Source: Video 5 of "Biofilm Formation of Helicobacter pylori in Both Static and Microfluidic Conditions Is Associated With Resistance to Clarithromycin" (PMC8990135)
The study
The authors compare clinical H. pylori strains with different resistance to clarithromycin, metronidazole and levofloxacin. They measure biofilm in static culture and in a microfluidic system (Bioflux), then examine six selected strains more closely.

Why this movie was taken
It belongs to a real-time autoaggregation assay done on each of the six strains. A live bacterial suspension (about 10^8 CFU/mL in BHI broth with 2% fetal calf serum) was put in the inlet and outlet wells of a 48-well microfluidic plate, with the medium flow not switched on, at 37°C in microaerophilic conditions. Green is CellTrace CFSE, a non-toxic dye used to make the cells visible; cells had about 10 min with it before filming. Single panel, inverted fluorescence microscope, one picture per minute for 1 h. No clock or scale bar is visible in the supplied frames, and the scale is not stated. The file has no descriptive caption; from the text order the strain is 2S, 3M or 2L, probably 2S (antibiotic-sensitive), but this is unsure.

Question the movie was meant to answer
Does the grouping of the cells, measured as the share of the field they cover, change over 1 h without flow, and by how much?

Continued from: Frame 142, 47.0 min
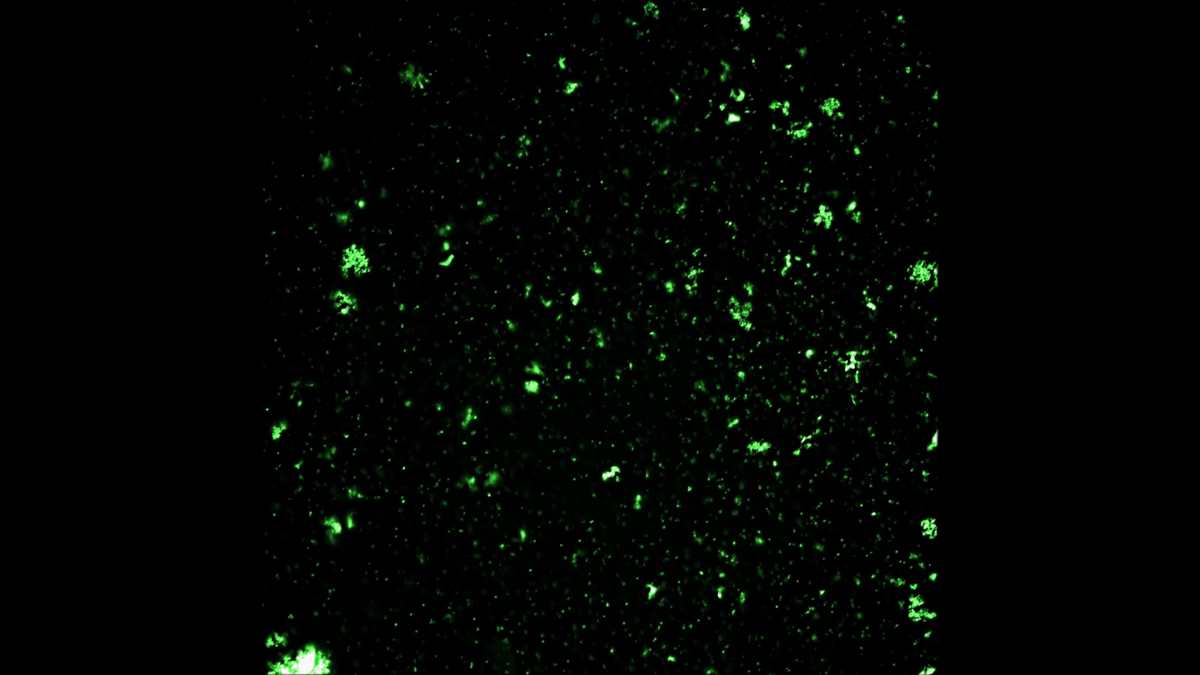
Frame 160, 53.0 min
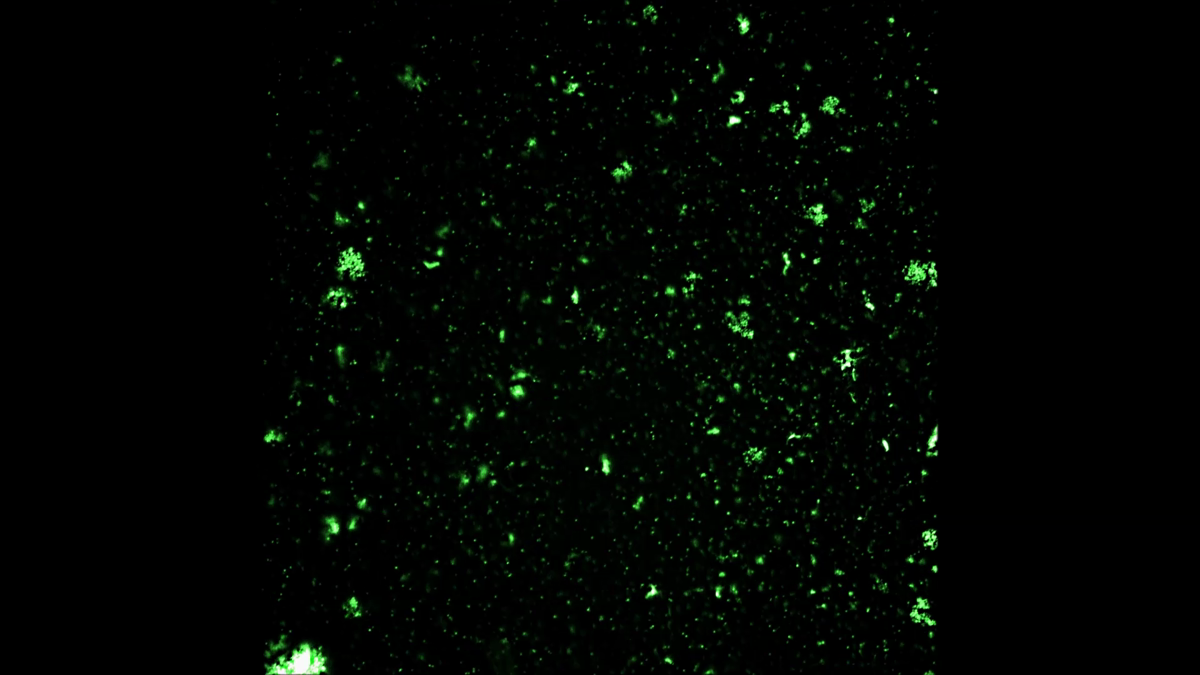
Aggregates are still sinking into place, and one shows the sequence unusually clearly. Above mid-field, a faint ring-like glow at 49 min, probably a clump out of focus, becomes a compact, bright group by 50 min and stays. By 53 min it looks looser and lacier, perhaps turning or spreading as it settles. Another group appears above the large edge mass at 49 min and also stays. Two below the left-edge pair brighten around 50 min but are dim by 53 min while staying in place, so they probably sank on through the focal plane.

The lacy cluster low on the right opens out again by 48 to 49 min. This favours tilting over the compaction I left open, and shows its cell contacts holding.

Left of centre, the cluster that settled beside an existing group drifts left with it, but their spacing widens by about half by 51 min and shrinks back by 53 min. A rigid bond is therefore unlikely; a loose link or simple neighbourhood in the same leftward current would fit. The left-edge pair moves slightly closer without merging. The crescents turn about 40 degrees further as one body. Free cells remain abundant.

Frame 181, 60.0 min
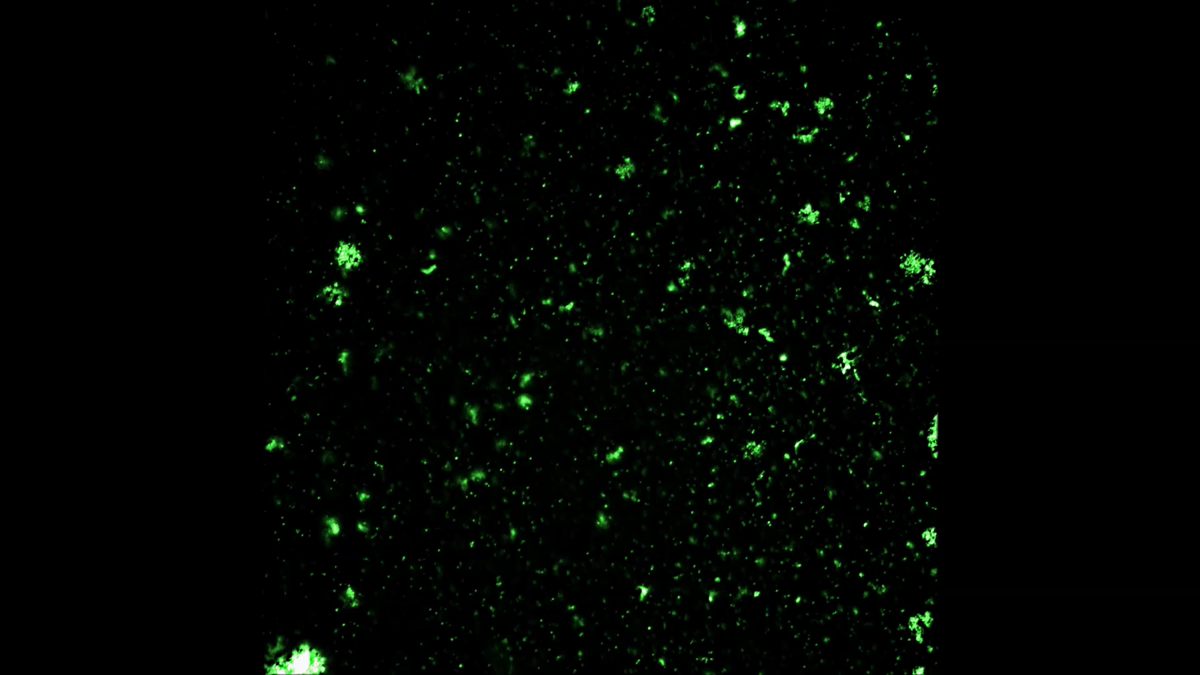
The bacteria end the hour as they spent most of it, with ready-made aggregates sinking among free cells and little lasting joining between groups. Beside the heart-shaped cluster, a faint ring-like glow at 55 min sharpens almost in place into a compact group by 58 min, probably a clump descending into focus. It lies close to the cluster at 60 min, but a gap remains. Meanwhile the group above the same cluster brightens from 54 to 56 min and then dims, so gains are partly offset by clumps leaving focus. Covered area ends at about 3.4%, slightly below its value at 53 min.

Adhesion within aggregates still holds: a lacy cluster toward the upper right swings from upright to nearly horizontal as one body. The two groups left of centre drift right together while their spacing again varies, as expected if they are not firmly bound. The left-edge pair closes slightly and reopens, ending about as far apart as it began.

Over the hour, settling, drift, tilting and brightness could all change covered area, so this measure alone cannot report new cell-to-cell adhesion here.

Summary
Live *H. pylori* cells and preformed aggregates are suspended together without pumped flow. Adhesion holds each aggregate together, while settling and residual currents decide which ones reach the imaged plane. At 0 min, lacy clusters and one dense edge mass already lie among many specks, probably single cells or tiny groups. Over the first 25 min both specks and clusters accumulate; afterwards the field is roughly in balance. New clusters arrive nearly whole, too abruptly for growth by division. Many drift rightward until about 25 min; the drift then weakens and changes direction. Diffuse patches sharpen almost in place at 7–8, 13–14, 32–33, 44–45 and 55–58 min, best explained by clumps sinking into focus. Other groups dim or leave the field. Clusters turn and tilt without breaking up, so their internal contacts are durable. Lasting joining between clusters is not demonstrated: the left-edge pair seems to touch at 17 min but reopens by 21 min, and the ring-shaped group and its neighbour come very close at 32 min, then separate. Free cells remain abundant at 60 min.

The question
Covered area does change, but not in a way that shows autoaggregation. At one fixed brightness cut-off it about doubles, from 1.8% at 1 min to 3.7% at 25 min, then stays between about 3.3 and 3.7% to 60 min. The opening picture is brighter overall (2.3%); measured from it, the rise over the hour is only about 45%, or nearly 80% with a lower cut-off, so the size of the change depends on the baseline and cut-off. Clusters already present brighten by roughly 1.3 to 1.6 times in the first 24 min, which explains part of the rise; the rest is mainly arrival of specks and clusters. The share of the covered area held in large clusters stays near 40–45% throughout, so free cells are not being converted into clusters on a large scale. Another movie of this assay shows a similar rise, and a temporary brightening there lifts its covered area sharply, confirming that the measure follows brightness too. If this is 2S, the conclusion applies to that strain only.

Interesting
First, two crescent-like groups left of centre move as one rigid body. Their spacing stays within about 7% for the hour and their mutual angle within about 10 degrees, while they rock back and forth over about 150 degrees (for example forward by 26 min, back by 31 min, forward again to 54 min). Shared flow or a slack tether would not keep the angle fixed, so a single bent aggregate or a stiff link is likely, with fairly high confidence. The link is unseen: it could be cells outside focus or unstained matrix. In other work, G27 aggregation was blocked by proteinase K but not by DNase [PMC13393416], so protein is a better guess than DNA. Z-stacks and protein and DNA stains would test this.

Second, adhesion looks stronger within aggregates than between them. Adhesive sites may be occupied inside clusters, or bonds may need longer contact. I am fairly confident of the pattern but not the cause; differences in height could fake encounters. Z-stacks and optical tweezers holding clusters together for set times would help.

Third, many cells stay free beside stable clusters. They may differ in surface adhesins, or simply meet too rarely within an hour; in shaken G27 cultures large aggregates were absent at 6 h and present by 24 h [PMC13393416]. Confidence in a subpopulation is low. Sorting free and clustered cells, re-testing aggregation and comparing AlpA and AlpB could distinguish these, with dead-cell staining as a control.

